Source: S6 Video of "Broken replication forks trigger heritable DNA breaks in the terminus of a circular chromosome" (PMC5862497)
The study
The authors use genome sequencing and time-lapse microscopy to follow DNA in the terminus region of the E. coli chromosome in mutants affected in DNA double-strand break repair or degradation. recB mutants lack RecBCD-dependent break repair.

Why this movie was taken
It shows a recB mutant whose normally circular chromosome has been made linear, cut near the dif site by the phage N15 tos/TelN system, for comparison with circular-chromosome cells. A parS site at ydeV, about 13 kb from one chromosome end, is bound by yGFP-ParB, so each copy that can be resolved appears as a green fluorescent focus. The paper does not explain the magenta channel. Single panel; living, untreated cells growing on an M9 glucose agarose pad at 30°C. Frame numbers (1 to 52) are printed top left; the paper gives 10 min between frames for these time-lapse experiments, so about 8.5 h. Scale bar 2 µm.

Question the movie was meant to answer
How does the labelled locus behave in individual cells and their descendants as they grow and divide?

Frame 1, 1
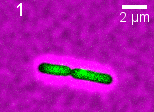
These are E. coli cells whose chromosome, normally a circle, is linear: TelN cuts at tos near dif and seals each end as a covalently closed hairpin. Replication still starts at oriC and runs outward to the two ends, so ydeV, close to one end, is copied late. yGFP-ParB binds and spreads around parS there, so a focus reports a resolvable copy of the locus, while unbound protein fills the cytoplasm. Two sisters lying together can merge into one focus.

In circular chromosomes the terminus stays near midcell until late, where the septum closes and FtsK helps clear the DNA. Earlier work on recB mutants with circular chromosomes found terminus DNA broken and lost around division, and without RecBCD such ends are neither repaired nor degraded normally. This movie asks whether every descendant keeps the locus when the terminus is no longer joined.

Here two cells, probably sisters, are finishing or have just finished division, still touching at a deep constriction. Each holds a ParB focus, so both appear to have inherited ydeV: one lies near midcell and is fainter, the other is brighter and nearer the new pole. The brightness difference alone does not give copy number. The cells appear dark within a bright halo in the unexplained channel, as in phase contrast, which outlines them.

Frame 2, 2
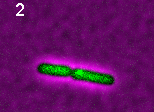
The right-hand sister clearly keeps ydeV. Its ParB focus stays compact and bright and now lies about 0.3 µm closer to the new pole, a shift within the range a locus can wander as the nucleoid rearranges after division. The left-hand sister no longer shows a focus that stands out from its grainy unbound yGFP-ParB, so whether it holds the locus is open for the moment.

Its faint midcell spot may have been a real ParB cluster that drifted out of focus or fell below detection, or only a patch of noise. Loss of the DNA around parS would also disperse ParB, but one frame cannot separate these, and a focus returning here would argue against loss.

The pair has lengthened slightly, by roughly 4%, so at least some growth continues, and the constriction still joins them. The dimmer halo reflects a change in imaging or display.

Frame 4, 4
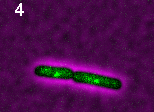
Both sisters carry ydeV. A compact ParB focus has returned near midcell in the left-hand cell and holds its place, so the gap at clock 2 was most likely a lapse in detection, and the alternative I raised there, loss of the locus, now looks unlikely.

In the right-hand sister the locus has moved from beside the new pole to about midcell, most of the way within one 10-min step, and then stayed. Circular chromosomes show the same terminus move from new pole to midcell after division, so joined ends do not seem essential for it here. MatP still bound to its sites on both arms could be holding the region there through ZapB and the division machinery, but this is a guess.

The pair lengthens by about 14%, roughly a 100 to 110 min doubling, so growth is healthy. One clear focus per cell fits a late-copied locus not yet duplicated, or sister copies still together.

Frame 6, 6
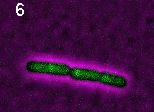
The right-hand sister has begun its next division: its envelope now pinches inward at about midcell, close to where ydeV sat at clock 4, while the shorter left-hand sister shows no clear constriction. The longer cell reaching division first fits size-linked timing. FtsZ and the septal wall enzymes presumably drive the pinch. The pair grew about 16% in 20 min, so growth remains healthy.

Neither cell now shows a compact ParB focus. The right-hand cell has a brighter, loose patch near the new pole and a weaker one just beyond the constriction, which could be sister copies moving into the two halves, but neither stands out enough to count. The left-hand cell has only a diffuse patch near midcell. Both foci faded together, and the left one has lapsed and returned before, so a focal shift is likely. Replication through parS, briefly displacing ParB, or DNA loss remains possible; returning foci in both halves would argue against loss.

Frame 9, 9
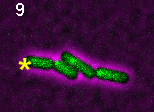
Both sisters have now divided or are very close to it, giving four cells. The right-hand one pinched first and the shorter left-hand one followed within about 20 min. Their summed length rose by roughly 25% in 30 min, so growth stays healthy, and the two inner cells have slid alongside each other.

In the right-hand pair both daughters carry ydeV: one focus lies well inside the inner cell, the other beside the new pole of the outer cell. The locus was therefore copied and shared, which argues against loss there; the loose patch near the end at clock 6 was probably a real copy.

The left-hand pair is asymmetric. The locus sat near midcell, then appeared as one focus just on the inner daughter's side of the septum, where it remains. The outer daughter, marked by the authors' asterisk, shows none. The locus may be broken and lost, uncopied, or both copies may lie in one daughter; since foci have lapsed before, absence needs later confirmation.

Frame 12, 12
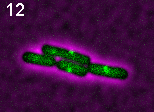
The daughters carrying ydeV are bringing it inward from their new poles. In the right outer cell the locus reached about midcell within one 10-min step and stayed, repeating its parent's movement. In the left inner cell it lingered near the new pole, blurred, then reformed as a focus inside the cell. This timing difference resembles ordinary nucleoid variability.

The right inner cell, the longest, probably holds two copies. Two neighbouring foci resolved near midcell, then one bright focus lay just beyond midcell and a fainter patch toward the old pole. No constriction is visible, so copying would precede division, but the fainter spot needs confirmation.

The left outer cell has shown no focus for four consecutive frames, favouring loss of ydeV over a detection lapse, though not proving it. It still lengthened by nearly 20%, like its sister. A replication fork that broke and was not repaired without RecBCD could have left it a truncated chromosome while its sister kept an intact one; this is a guess.

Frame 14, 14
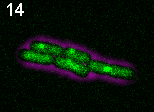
The right inner cell is dividing, and both halves carry ydeV, which confirms that the fainter spot at clock 12 was a second copy. One ParB focus sits well inside the old-pole half; the other lies just beyond the septum in the new-pole half. The envelope pinched between them within one 10-min step and has since deepened. Copying and separation therefore preceded visible constriction, so this division probably did not trap the locus, even though one copy stays close to the septum.

The right outer cell keeps one broad focus near midcell, and its envelope may be starting to narrow just beyond it. The left inner cell's compact focus has become a streak of two patches along the cell axis. Sister copies separating is plausible, but the display is brighter here and exaggerates grainy unbound ParB.

The left outer cell still shows only a diffuse patch near its outer pole. Six frames without a focus strengthen the case for loss, yet the cell lengthened by roughly 10%, so growth has not stopped.

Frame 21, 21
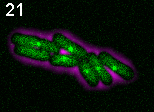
The six locus-carrying cells come from three divisions, and each new daughter inherited ydeV. In the right outer cell the broad focus was two copies: one ParB focus appeared on each side of the septum, stayed near the new poles for several frames, then moved to about midcell. The left inner cell divided one step later, again with a focus on each side. Its daughters' foci blurred and wandered, even toward the old poles, before lying more centrally, so the copies are mobile rather than fixed at the septum. The clock 14 streak was thus probably separating copies.

This left inner cell is the sister of the cell without a focus, so the suspected loss did not recur at its next division. A break passed on through an intact-looking sister is therefore not supported here, though this is one lineage.

The left outer cell still lacks a focus, has lengthened only about 5% in 70 min and has not divided, while the right inner cell's old-pole daughter grew by about 40%. Unrepaired DNA damage probably stalled it.

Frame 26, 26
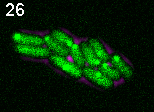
The four granddaughters of the original right-hand sister have now divided or nearly so, and all eight daughters carry ydeV. In the neighbouring pair of right inner origin and the pair of right outer origin, ParB foci first separated and then lay on opposite sides of the new septum. Copying thus again preceded division, roughly 100 to 120 min after the last one, in line with the growth rate.

Most copies lie near new poles, but in the outermost left daughter the locus moved to the old pole over about 30 min. Unjoined ends might permit such excursions, though this is a guess.

The two daughters of the left inner cell, born later, have not visibly divided. One has an enlarged focus that briefly resolved into two, probably sister copies.

Their focus-less aunt still shows no focus and no clear lengthening. Its brighter, patchy ParB mainly reflects the general brightening. No new loss appears among the locus-carrying descendants, so the suspected loss remains an isolated event here.

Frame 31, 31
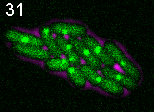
The locus is returning to midcell in most of the newly divided cells. In the central and right-hand daughters, ParB foci left the new poles within one to two 10-min steps and then stayed fairly central. Their parents showed the same movement, so it recurs without a joined terminus. One daughter, near the stalled cell, instead keeps its focus near the pole for the whole interval. The outermost left cell, whose locus had crossed to the old pole, held it there until clock 28, then brought it near midcell in one step; that focus is now large and elongated, perhaps unresolved sister copies.

The left inner cell's daughter with the enlarged focus divided around clock 29, and each half carries a focus beside the new septum, confirming two copies. Its sister, lower and to the right, has kept only one resolvable focus near midcell. The cell now begins to narrow just beyond that focus, which leaves the outer half diffuse, so its inheritance needs watching.

Two central cells hint at copying, one by a brief doublet and the other by two foci now, but this needs confirmation.

Every locus-carrying cell still shows ydeV. The focus-less aunt remains without it and has barely lengthened, supporting lasting arrest.

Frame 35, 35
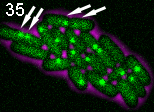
Two divisions have now apparently given only one daughter ydeV, so the loss at clock 9 no longer looks isolated, as I called it at clock 26. In the far-right cell, one ParB focus sat near midcell, then lay in the outer half, and by clock 33 a division had left it beside the new pole of the outer daughter. The inner daughter, marked by the asterisk, has shown no clear focus for three frames. In the lower cell, the left inner cell's right-hand daughter, a septum closed at clock 32 just beyond the single focus. The inner half kept it, and the outer half has been diffuse for four frames. This second cell descends from the sister that kept ydeV at clock 9, but after one normal division, so it need not carry the same break.

In the far-right event the locus-bearing sister brings its copy inward, as in the first. A broken, unrepaired replication fork could explain these divisions, but late copying or a missed focus is still possible.

Elsewhere copying proceeds: single foci resolve into pairs in several central and right-hand cells. The outermost left cell (left arrows) resolves its elongated focus into two, supporting sister copies. The top cell is dividing (right arrows), but only one half has a compact focus; the other has grainy patches.

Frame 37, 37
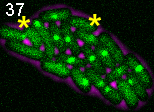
Two further divisions now appear to give only one daughter ydeV, so loss is becoming a recurrent outcome. In the top cell, the retaining daughter carries its ParB focus from beside the septum to about midcell within two 10-min steps, while its sister (right asterisk) has only diffuse patches.

The left cell is more informative. Its two foci at clock 35 became one, in the outer half near midcell; with division, that half keeps only a weak spot near the septum and the inner half (left asterisk) has none. If the two spots were sister copies, one was lost after copying, or both went to the outer daughter; simple failure to copy fits less well. Breakage around division without RecBCD repair is plausible, but these absences are only one or two frames old.

Elsewhere segregation works: two central pairs move well apart, and a lower cell's focus broadens, then splits. The lower-left cell's focus has become diffuse, perhaps a detection lapse.

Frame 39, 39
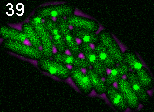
The four recent focus-less daughters now look more like cells that have really lost *ydeV*, because brief detection lapses elsewhere have recovered and theirs have not. The inner daughter of the left cell, the sister of the top cell, the far-right inner daughter and the lower cell's outer daughter still show only diffuse ParB. The left cell's outer daughter keeps the locus: its weak spot sharpened into a focus beside the septum, then faded to a patch. The top cell's focus blurred and reformed near midcell.

The lower-left cell's focus returned within one step and is now bright, so its diffuse state at clock 37 was a lapse and not loss.

Copying and segregation continue in other lineages. One central focus stretches, then resolves into two, probably sister copies. The lower cell that kept *ydeV* at clock 32 has copied it: its two foci move about three times farther apart while a notch appears in the envelope between them. The half toward the left has only a weak patch, so its inheritance needs confirmation. Losing the locus is therefore still an outcome of particular divisions, perhaps from unrepaired breakage, rather than a colony-wide failure.

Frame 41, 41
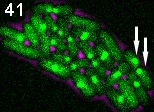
The sister that kept *ydeV* when the far-right daughter lost it has now copied the locus. Its single focus resolves into two within one 10-min step (arrows). The weaker focus then brightens, and a ParB-poor gap lies between them, probably a forming septum with one copy on each side. If so, both daughters should inherit *ydeV*. A break passed on through the retaining sister would instead predict loss here, though division is not yet confirmed.

The lower cell, which kept the locus at clock 32, has already shared it. The weak patch in its left half sharpened into a close doublet and then one bright focus, while the right half keeps its own. With the clock 21 result, this makes two retaining lineages whose next division gave both daughters a copy.

The top cell, which also retained its copy, shows a lengthened focus and then a close doublet, so its end region also appears to have been copied. The left cell's outer daughter regains a compact focus, so its faded patch was a lapse. The four recent focus-less daughters remain diffuse, strengthening the case for loss.

Copying continues elsewhere: two central foci each split into a pair, and older pairs move apart.

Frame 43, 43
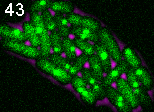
The sister that kept *ydeV* when the far-right daughter lost it has now passed a copy to each of its own daughters. A clear gap separates the two halves, each with a ParB focus, so the division expected at clock 41 appears complete or nearly so, and no break was evidently passed on. In the upper daughter the locus moved from near the septum to the old pole within one 10-min step and stayed, an excursion like that at clock 26.

The top cell's doublet first moved apart, supporting sister copies. It now seems divided, with a compact focus in the left half but only diffuse ParB in the right. Loss after copying is possible, but one frame cannot exclude a lapse.

The earlier focus-less daughters remain diffuse, strengthening loss, while the left cell's outer daughter keeps its focus. Elsewhere several lower cells resolve single foci into axial pairs; a central cell's brief doublet re-merges, consistent with sister copies still moving close together.

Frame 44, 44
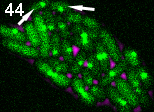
The cell that kept *ydeV* when its sister at the top lost it has now passed the locus to both of its own daughters (arrows). The left one keeps its compact ParB focus, and a focus has returned in the right one within one 10-min step, so its diffuse signal at clock 43 was a detection lapse and not loss. This is the fourth retaining lineage, after those at clocks 21, 41 and 43, in which the next division shares *ydeV* normally. The sister that lost its copy may therefore have carried the damage, with the retained chromosome still able to be copied.

That focus-less sister is dividing too. A deep ParB-poor gap opens at its middle, and both halves are diffuse. It had lengthened since its birth, so losing *ydeV* does not by itself stop growth or division, unlike the long stall of the first focus-less cell. The other cells diffuse since earlier divisions still show no focus, including the left cell's inner daughter.

Elsewhere, a lower-edge cell's round focus lengthens into two touching lobes and a central one broadens, probably sister copies beginning to separate. Several central foci fade while others appear nearby. With foci lapsing this readily, those single-frame absences do not count as losses.

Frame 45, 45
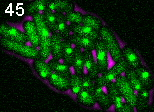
Sister copies of *ydeV* are separating in several cells at once. In two lower-edge cells, the drawn-out ParB focus seen at clock 44 becomes two compact foci along the cell axis, and the broadened central focus likewise resolves into a well-spaced pair. All three change within one 10-min step, supporting copied ends that had stayed together and then parted. In the leftmost of these lower-edge cells, a ParB-poor gap lies between the foci, perhaps a forming septum with one copy on each side. A lower-right cell's focus also stretches into two lobes, likely an earlier stage.

Other clusters come and go: a central patch sharpens into a broad focus and foci appear near the right edge, while another central focus fades. I still treat such single-frame changes as detection.

The left cell's inner daughter and the far-right daughter remain diffuse, so loss stays the best explanation there. Replication and segregation of this end evidently continue in many neighbouring lineages despite missing RecBCD.

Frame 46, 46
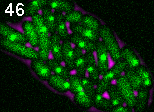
The two lower-edge cells that separated their *ydeV* copies at clock 45 seem to be parting them into daughters. In the leftmost, the copy beside the ParB-poor gap has crossed its half to the far, old pole within one 10-min step, while its partner has shifted inward. This resembles the excursions at clocks 26 and 43, so the linear end can move far soon after separation. In the neighbouring cell, the foci instead draw closer, with a small notch between them. They may now sit on either side of a forming septum, though division is unproven.

Other pairs keep separating. The lower-right cell's two lobes become distinct foci, supporting sister copies, and the central pair spreads further apart. A focus at the right edge may also have split, but needs confirmation. Other foci sharpen or fade, within the usual detection flicker.

The left cell's inner daughter and the diffuse cells toward the right still show no clear focus, which remains consistent with loss confined to particular cells.

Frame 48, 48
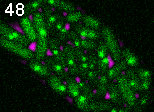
Sister copies of *ydeV* are parting in several cells together, including the left cell's outer daughter, which kept the locus when its sister lost it. Its compact ParB focus becomes a close doublet, so this retained end too has probably been copied, though sharing it between daughters remains to be seen. In a right-central cell, one bright focus stretches and then becomes two within 20 min, and two upper-central foci do the same, presumably as cohesion between the copied ends gives way.

Division is following separation at the lower edge. The two foci flanking the notch at clock 46 now lie about twice as far apart across a ParB-poor gap, supporting one copy per daughter. The right-edge pair keeps widening, confirming that split. A central doublet re-merges, so early separation is reversible.

The left cell's inner daughter remains diffuse, consistent with loss. A weak focus appears among the diffuse cells toward the right, but one frame cannot show recovery or identify its cell.

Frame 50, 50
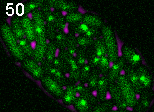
Sister copies of *ydeV* now appear to be parting in the left cell's outer daughter. The close ParB doublet of clock 48 separates to more than twice its spacing within 20 min, and small notches flank the envelope between the two signals. A septum is probably forming there, as in the earlier retaining lineages. Only one half has a compact focus, though; the other has a loose patch, so inheritance by both daughters is unconfirmed.

Separation remains reversible. An upper-central doublet merges into one bright focus, then becomes an unequal pair, and the right-edge pair, which I said was widening, draws back until its foci nearly touch. Copied ends probably stay mobile until division isolates them. Two central-left foci broaden or resolve into pairs, while some lower-left foci fade, which may be detection lapses.

The left cell's inner daughter stays diffuse without clear lengthening or division, consistent with loss and arrest. The weak signal among the right-hand diffuse cells has not sharpened, so it does not establish recovery.

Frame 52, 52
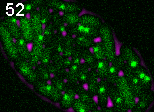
The left cell's outer daughter, which kept *ydeV* when its sister lost it, has now given a copy to each of its own halves (arrows). The loose patch of clock 50 sharpens into a ParB focus within one 10-min step. The two foci then move to roughly twice their clock 50 spacing: one copy runs toward the far pole while the other stays near the probable septum. All five retaining lineages have therefore shared the locus at their next division or apparent division, with no sign that the retained chromosome was broken.

One possible model is that an unrepaired fork leaves one linear daughter chromosome truncated and its sister whole. In a circle, the broken arm would stay joined to the unbroken DNA and might be caught by the next septum; free ends could avoid this. The two foci in the left cell before its loss fit poorly with a fork that broke before reaching *ydeV*, so that event may be loss of an already copied end, as is usual in circular recB cells (PMC5638614).

Elsewhere, doublets near the right edge separate and rejoin, so sister copies remain mobile. The long diffuse cell at the left edge still lacks a focus. A compact focus lies beside the right-hand diffuse cells, but its cell is uncertain, so recovery remains unproven. One long cell beside the left cell keeps a single focus near its middle and has not visibly divided since its birth at about clock 23, so slow cycling also affects a cell that kept the locus.

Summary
TelN turns the circle into a linear, hairpin-ended chromosome. Forks still run outward from oriC, so ydeV, near one end, is copied late. yGFP-ParB foci show where it lies. From two cells at clock 1, most descendants copied the locus, separated the copies and divided with one on each side of the septum, about every 100 to 120 min (clear by clocks 14, 21 and 26). After division the locus usually started near the new pole and moved to midcell. Sister foci sometimes rejoined before parting.

Five divisions appeared to leave only one daughter with ydeV: one by clock 9 (about 80 min), one at clock 32 (310 min, not marked by the authors), one by clock 33 (320 min) and two by clock 37 (360 min). Each retaining sister then passed ydeV to both halves, by clocks 21, 41, 43, 44 and 52. The focus-less cells fared differently: the first lengthened slowly and three others also did not visibly divide, but the top one divided at clock 44. Without RecBCD, a broken fork could leave one daughter's chromosome truncated, but this movie does not show breakage itself, and in one event (clocks 34–37) two foci were visible before the loss.

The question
The movie answers partly. Usually ydeV is duplicated and inherited by both daughters, but occasionally one daughter appears to lack it. The retaining sister's next division is normal, so the apparent loss does not recur at the next division (losses: clocks 9–12, 32–35, 33–35 and 37; sharing: 14–21, 37–41, 41–43, 44 and 50–52). The clock 32 loss arose in a daughter of the first retaining sister, one normal division later. Some sharing events rest on incomplete or only apparent septa.

Foci lapsed and returned (clocks 2–4, 37–39, 43–44), so an absent focus suggests loss but does not prove it. Crowding makes late identities uncertain. There are only five events, the compared circular-chromosome cells are not shown, and neither breakage nor copy number is measured.

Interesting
1. Loss does not repeat at the retaining sister's next division. In circular recB chromosomes, a cell that keeps the focus usually produces a focus-less cell at each later division, and loss depends on division and usually follows copying (PMC5638614). Free ends may prevent a broken arm from being trapped by the next septum. I am fairly confident of the pattern, less of the cause. Test: score many pedigrees in isogenic circular and linear strains, and map end coverage by sequencing sorted cells.

2. Focus-less cells have different fates. The first grew only about 5% in the 70 min to clock 21, from about 2.3 to 2.9 µm between clocks 14 and 46, and never visibly divided; the left cell's inner daughter stayed near 2 µm; the top one grew and divided. In another movie of the study, focus-less recB cells with a linear chromosome divided repeatedly. The amount of DNA lost may decide, but that is a guess, and one cell that kept ydeV also went undivided from about clock 23 to the end. Test: label loci at increasing distances from the end, with a DNA stain and an SOS reporter.

3. The locus recentres after division without a joined terminus, yet sometimes crosses to the old pole (clocks 26, 43, 46). MatP may still anchor it, with free ends allowing excursions. Recentring is well supported; the explanation is not. Test: track it faster, with and without MatP, in both chromosome forms.

